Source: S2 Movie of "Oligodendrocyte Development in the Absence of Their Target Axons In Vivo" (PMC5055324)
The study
The authors film living zebrafish larvae to ask which aspects of oligodendrocyte development depend on the axons normally targeted for myelination. They use the kinesin-binding protein mutant kbp st23, in which outgrowth of reticulospinal axons, large axons of the ventral spinal cord, is disrupted.

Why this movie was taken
It is the representative mutant time-lapse, paired with a wild-type one (S1 Movie). It shows the posterior spinal cord of a kbp st23; Tg(olig2:EGFP; sox10:mRFP) larva, anaesthetised in agarose at 28.5°C. Single panel, lateral view, anterior left, dorsal up. Green: cytoplasmic olig2:EGFP; the ventral green band contains motor neurons and pMN precursors. White: membrane-tethered sox10:mRFP, showing cell outlines and processes. In the spinal cord, cells with both markers are oligodendrocyte precursors (OPCs) or their descendants. Maximum projections of confocal z-stacks (20x), one every 14 min; printed clock 0 to 798 min. These recordings began at around 60 h postfertilization; the exact age of this larva is not given. No scale bar is visible in the frames supplied.

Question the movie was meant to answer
How do the position, number, shape and behaviour of oligodendrocyte-lineage cells change over time in the posterior spinal cord of this mutant?

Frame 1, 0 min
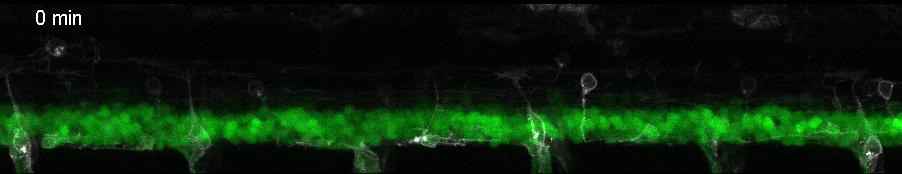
The posterior spinal cord is at an early stage of oligodendrocyte development: its pMN domain is densely populated, but only a few candidate lineage cells have visible processes. In zebrafish generally, pMN precursors produce motor neurons and then OPCs. OPCs migrate, divide and probe axons with motile processes, and some differentiate and wrap axons in myelin. Large reticulospinal axons, descending from the hindbrain, are normally among the first ventral targets. Their outgrowth is disrupted in kbp mutants, so the movie asks what OPCs do when these targets are depleted, although other axons remain.

Here olig2:EGFP fills a continuous ventral band of motor neurons and precursors, with motor roots leaving at segmental intervals. The sox10:mRFP-labelled membranes at these roots probably belong largely to peripheral glia. A bright cell at the band's ventral edge extends processes along the cord and is a likely OPC, though the crowded EGFP makes co-expression hard to confirm. The round cell in the close-up has mRFP at its membrane but no evident EGFP inside, and sends a single unbranched process down through the band. It is more likely a sox10-reporter-expressing neuron than an OPC. I see no clear double-labelled cell in the dorsal cord and no convincing myelin sheaths.

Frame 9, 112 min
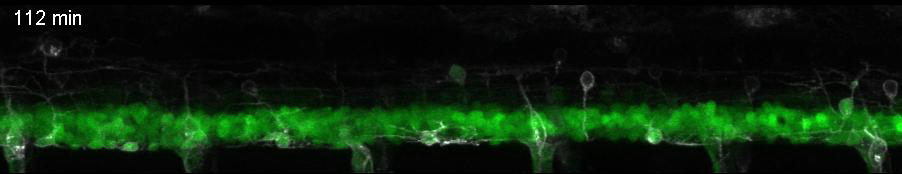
Oligodendrocyte precursors are now leaving the pMN domain and heading dorsally, so lineage cells still disperse in this mutant. In the close-up, a cell with EGFP inside and mRFP around its membrane starts deep in the band. It shifts to the dorsal edge between 42 and 56 min, pauses, then bulges out by 98 min, with a process reaching further dorsally and an EGFP-containing swelling along it by 112 min. This stop-and-go movement suggests that the process explores ahead and the soma is pulled after it, probably by actomyosin and microtubule forces. A second EGFP-positive cell, probably also an OPC though its mRFP is faint, emerges mid-cord and sits clear of the band by 98 min.

The ventral candidate stays put but branches more, strengthening its OPC identity, and other double-labelled cells become distinct along the ventral edge. The round mRFP-only cell has not moved, consistent with a neuron. Wild-type OPCs also migrate dorsally, so this alone does not show a mutant effect.

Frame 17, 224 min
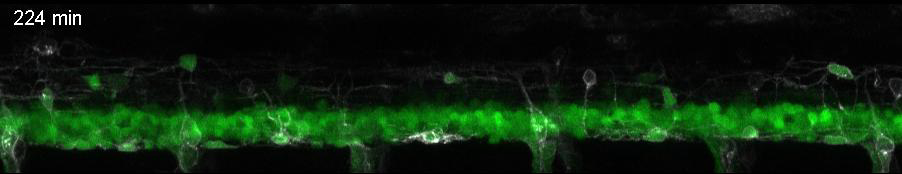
Oligodendrocyte precursors (OPCs) now leave the pMN domain at several places, and those that get dorsal turn to settle among longitudinal tracts. The posterior cell supports the process-first model: by 126 min its soma has advanced to about where the swelling lay, with a tail still rooted in the band. It then slows, climbs again by 168 min, becomes triangular at 182 min and by 224 min lies lengthwise, with processes along the cord and fine branches below. That realignment probably reflects contact with remaining axons, though the axons are unlabelled.

Anteriorly, one EGFP-positive cell rises from the band to the dorsal tract between 126 and 224 min; another stops lower and drifts anteriorly. A further cell emerges posteriorly by 224 min. The mid-cord cell changes shape but hardly moves.

Ventrally, a round double-labelled cell flattens lengthwise between 154 and 168 min, so OPCs populate ventral territory too. I see no clear division or sheath.

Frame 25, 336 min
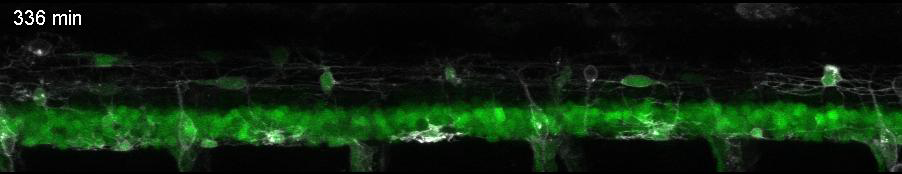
Oligodendrocyte precursors are still repositioning after they leave the pMN domain, so reaching the dorsal cord does not mean settling there, as I implied earlier. The anterior cell that had reached the dorsal tract appears to drop back between 238 and 266 min, then slides posteriorly and elongates by 322 min. Its lower neighbour rises instead. A new OPC emerges mid-cord by 238 min and climbs steadily, while the posterior emigrant climbs by 266 min, then turns lengthwise and shifts anteriorly before slowing. This suggests that OPCs sample several tracts, with longitudinal substrates, probably remaining axons, guiding their alignment.

The older posterior cell has nearly stopped and is remodelling its arbor: fine ventral branches give way to many parallel longitudinal processes by 322 min. This could be early commitment to myelination, but I see no clear sheaths. Its rounding at 336 min could precede division or reflect a brief shape change. Ventrally, a posterior OPC builds a denser arbor in place.

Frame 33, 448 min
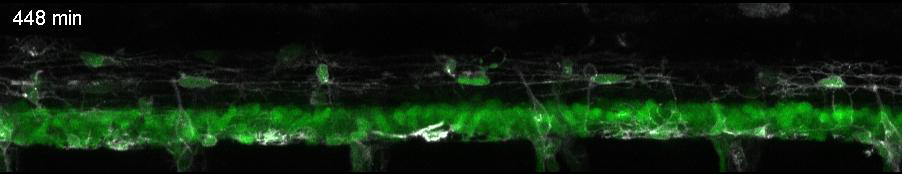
Oligodendrocyte differentiation probably begins in this interval, while other precursors are still leaving the pMN domain. At the anterior end, a double-labelled dorsal cell with a branched arbor lays down short, thick mRFP-labelled segments beside its soma by 392 min. They resolve into one straight, smooth segment along the tract, beside a curved process, by 434-448 min. This is a good candidate for a first nascent sheath, probably on a remaining axon, though wrapping is not resolved.

In the close-up, a strongly EGFP-positive cell, probably an OPC though its mRFP is faint, sends a thin process dorsally by 350 min while its soma stays in the pMN domain. The soma tapers into that process at 392 min, is free of the band at 406 min and lies along the longitudinal tract by 448 min. This supports process-first migration, with adhesion probably holding the soma until traction pulls it free.

The bright ventral cell loses its fine branches and consolidates its membrane into a few thick, smooth profiles by 392 min. These could also be early sheaths, or a retracting arbor.

The posterior cell's rounding was transient: it flattens by 350 min without visible division and expands its arbor. Two other dorsal cells slide anteriorly, then pause.

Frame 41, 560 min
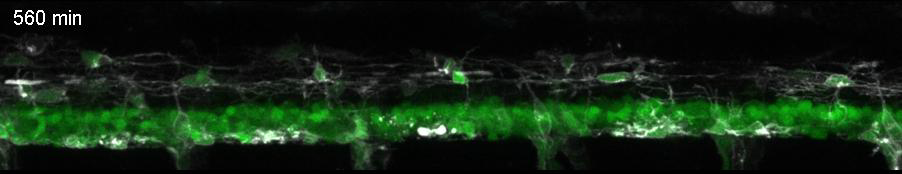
The bright ventral oligodendrocyte-lineage cell is dying; the authors' companion movie of oligodendrocyte death includes this same cell. Its thick mRFP-labelled processes persist to 476 min, but by 490 min they have given way to a compact mass with scattered puncta along the band. By 518-560 min the mass has broken into rounded bodies, resembling apoptotic fragmentation. Whether those processes had been early sheaths is unresolved. Lack of axon-derived survival support could explain the death, but one cell cannot show this.

New cells still emerge. In the close-up, an OPC bulges from the pMN domain at 490 min behind a dorsal process, is clear by 504 min with a trailing mRFP-rich tip, and lies lengthwise by 546 min, again process-first. A little further posteriorly, another EGFP-positive cell rises from the band between 504 and 546 min and overlaps an elongated dorsal cell by 560 min.

Beside the close-up cell's anterior neighbour, the straight mRFP segment lengthens and stays bright, as expected of a nascent sheath rather than an exploratory process. A second straight segment appears mid-cord by 504 min beside a double-labelled cell and persists, so probable ensheathment is spreading along the dorsal tract.

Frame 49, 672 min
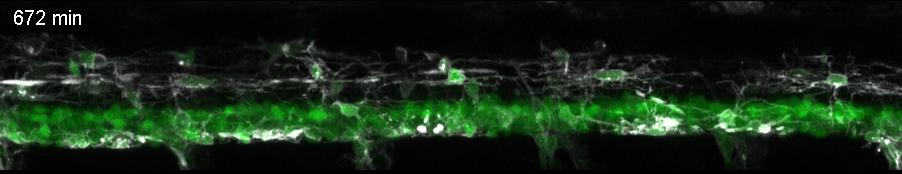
Oligodendrocyte precursors (OPCs) divide dorsally while other lineage cells probably begin differentiating, so losing most reticulospinal targets has abolished neither process. An anterior dorsal cell with faint EGFP rounds up inside a bright mRFP outline at 630 min. By 644 min a bright partition splits it into two lobes, and by 658-672 min only a bright spot remains between faint EGFP on either side. This sequence is very probably mitotic rounding, cytokinesis and re-spreading; a dorsal OPC in the authors' wild-type movie divides in the same way. Two EGFP bodies that separate further anteriorly by 616-630 min are instead the earlier emigrant passing its elongated neighbour.

In the close-up, the densely branched ventral posterior cell forms short, thick mRFP-labelled profiles near the dorsal edge of the pMN domain. They are distinct by 602 min and persist, and the brighter one looks longer at 672 min. These are probably nascent sheaths, although this cell could instead be ensheathing neuronal cell bodies. Anteriorly, more straight mRFP segments line the longitudinal tract.

Another OPC reaches the band's upper edge by 616-630 min and stays there, extending processes. The dying cell's round remnants shrink but persist, supporting death with slow clearance.

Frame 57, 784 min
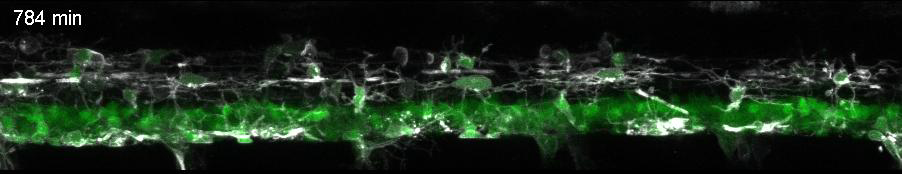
Oligodendrocyte precursors (OPCs) are still migrating while other lineage cells probably ensheath axons and perhaps neuronal cell bodies. In the close-up, an OPC just above the pMN domain sends a process dorsally by 686 min. Its soma follows, passing its neighbour and the straight mRFP segment by 728 min, then slows. The neighbour turns lengthwise between 714 and 728 min and broadens by 770 min, perhaps flattening on the tract or enlarging before division; I see no split.

Posteriorly, the short profiles near the pMN domain's dorsal edge become a long, straight oblique line by 714 min and persist. That favours nascent sheaths on an axon over ensheathed cell bodies at this site, though wrapping is not resolved. A second thick profile forms at the ventral edge by 714 min, so ventral axons probably remain available.

Dorsally, mRFP-labelled membrane also curves round cell-body-sized spaces. A second hoop forms beside an anterior dorsal cell by 700-714 min, and a mid-cord hoop brightens and persists. In this mutant at 4 days, oligodendrocytes do wrap neuronal cell bodies (PMC5912901), so these may be early examples, although some rings could be reporter-expressing neurons.

The dying cell's round remnants break into smaller, irregular pieces, consistent with continuing clearance.

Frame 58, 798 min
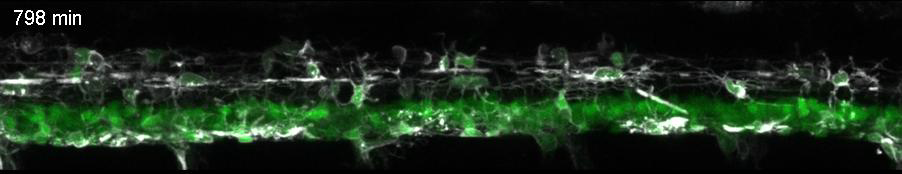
An oligodendrocyte precursor (OPC) withdraws its trailing process from the pMN domain as its soma shifts dorsally. In the close-up, the EGFP-filled soma of this posterior cell still trails a thick, mRFP-rich process into the band at 784 min. By 798 min the process has collapsed against the soma, which has risen and tilted, while its branched dorsal processes stay spread along the tract. Losing ventral adhesion probably lets actomyosin contraction pull in the rear, although a sheath-forming cell could also simply be pruning a process.

The oblique profile and the thick ventral profile barely change, as expected of stable nascent sheaths rather than exploratory processes, though wrapping is still unresolved. The broad mid-cord neighbour becomes fainter and less distinct, with no resolvable division.

Over this movie, OPC emergence, migration, division and probable differentiation all continue with most reticulospinal targets missing. One ventral cell dies and one dorsal OPC very probably divides, but any change in rates of survival or proliferation needs counts against wild type.

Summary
Oligodendrocyte-lineage cells arise from the ventral pMN domain, spread through the cord, probe axons and in some cases differentiate. At 0 min, few candidate oligodendrocyte precursors (OPCs) were recognisable, and none was clear dorsally. From about 42 min, OPCs left the pMN domain, typically sending a process dorsally before the soma followed (clearest at 350-448 and 490-546 min). On longitudinal tracts, probably containing remaining axons, they turned lengthwise, but several then slid along or changed level. Other lineage cells spread and branched ventrally. One bright ventral cell consolidated its processes by 392 min, collapsed between 476 and 490 min, and fragmented by 518-560 min as it died. Straight mRFP-labelled segments appeared anteriorly in the dorsal tract from 392 min and mid-cord by 504 min, and thick profiles formed posteriorly by about 602 min. Their persistence suggests nascent sheaths, although wrapping was not resolved. A dorsal OPC very probably divided at 630-672 min. Recruitment, division and probable differentiation therefore overlapped.

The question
The movie answers partly. Position: OPCs disperse dorsally while others remain ventral (0, 224 and 448 min). Number: dorsal EGFP-positive cells clear of the band rise from none to about eight or nine at 224-560 min and about twelve by 616 min. Visible emigration explains much of this, and division contributes. Shape: compact cells become branched, and some probably form sheaths (448, 672 and 798 min). Behaviour: cells advance in steps, realign, remodel, divide and, in one case, die. These steps therefore do not require a full set of reticulospinal axons. In the authors' wild-type movie, sheath-like segments line much of the ventral edge by 784 min, whereas here they are patchy ventrally and more conspicuous dorsally. That fits loss of ventral targets, but stage and display settings may differ. One larva of each kind cannot give rates; follow-up work reports about 54% of the normal oligodendrocyte number in the posterior cord of this mutant (PMC5912901).

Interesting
1. From about 546 min, mRFP-labelled membrane curves round cell-body-sized spaces beside an anterior dorsal cell, and later mid-cord and beside the posterior dorsal cell. Lineage cells may be enclosing neuronal cell bodies when axonal targets are scarce. My confidence is moderate: this mutant's oligodendrocytes do so at 4 days (PMC5912901), but reporter-expressing neurons or overlapping processes could also make rings. A neuronal reporter and single z-slices at this stage would test whether wrapping starts this early.

2. The ventral cell died after its processes had thickened. It may have begun differentiating, then lacked axonal support. Death: confident, since the authors also present this cell as a death; cause: low confidence. Compare death rates with wild type, using a caspase reporter and labelled axons, and restore kbp in neurons only.

3. Somata repeatedly followed leading processes, and one rear process collapsed as its soma rose (784-798 min). Process adhesion and rear contraction may pull cells dorsally. I am confident of the sequence, not the mechanism. Image actin and myosin in single OPCs every minute, cut leading processes with a laser, and inhibit myosin in OPCs.

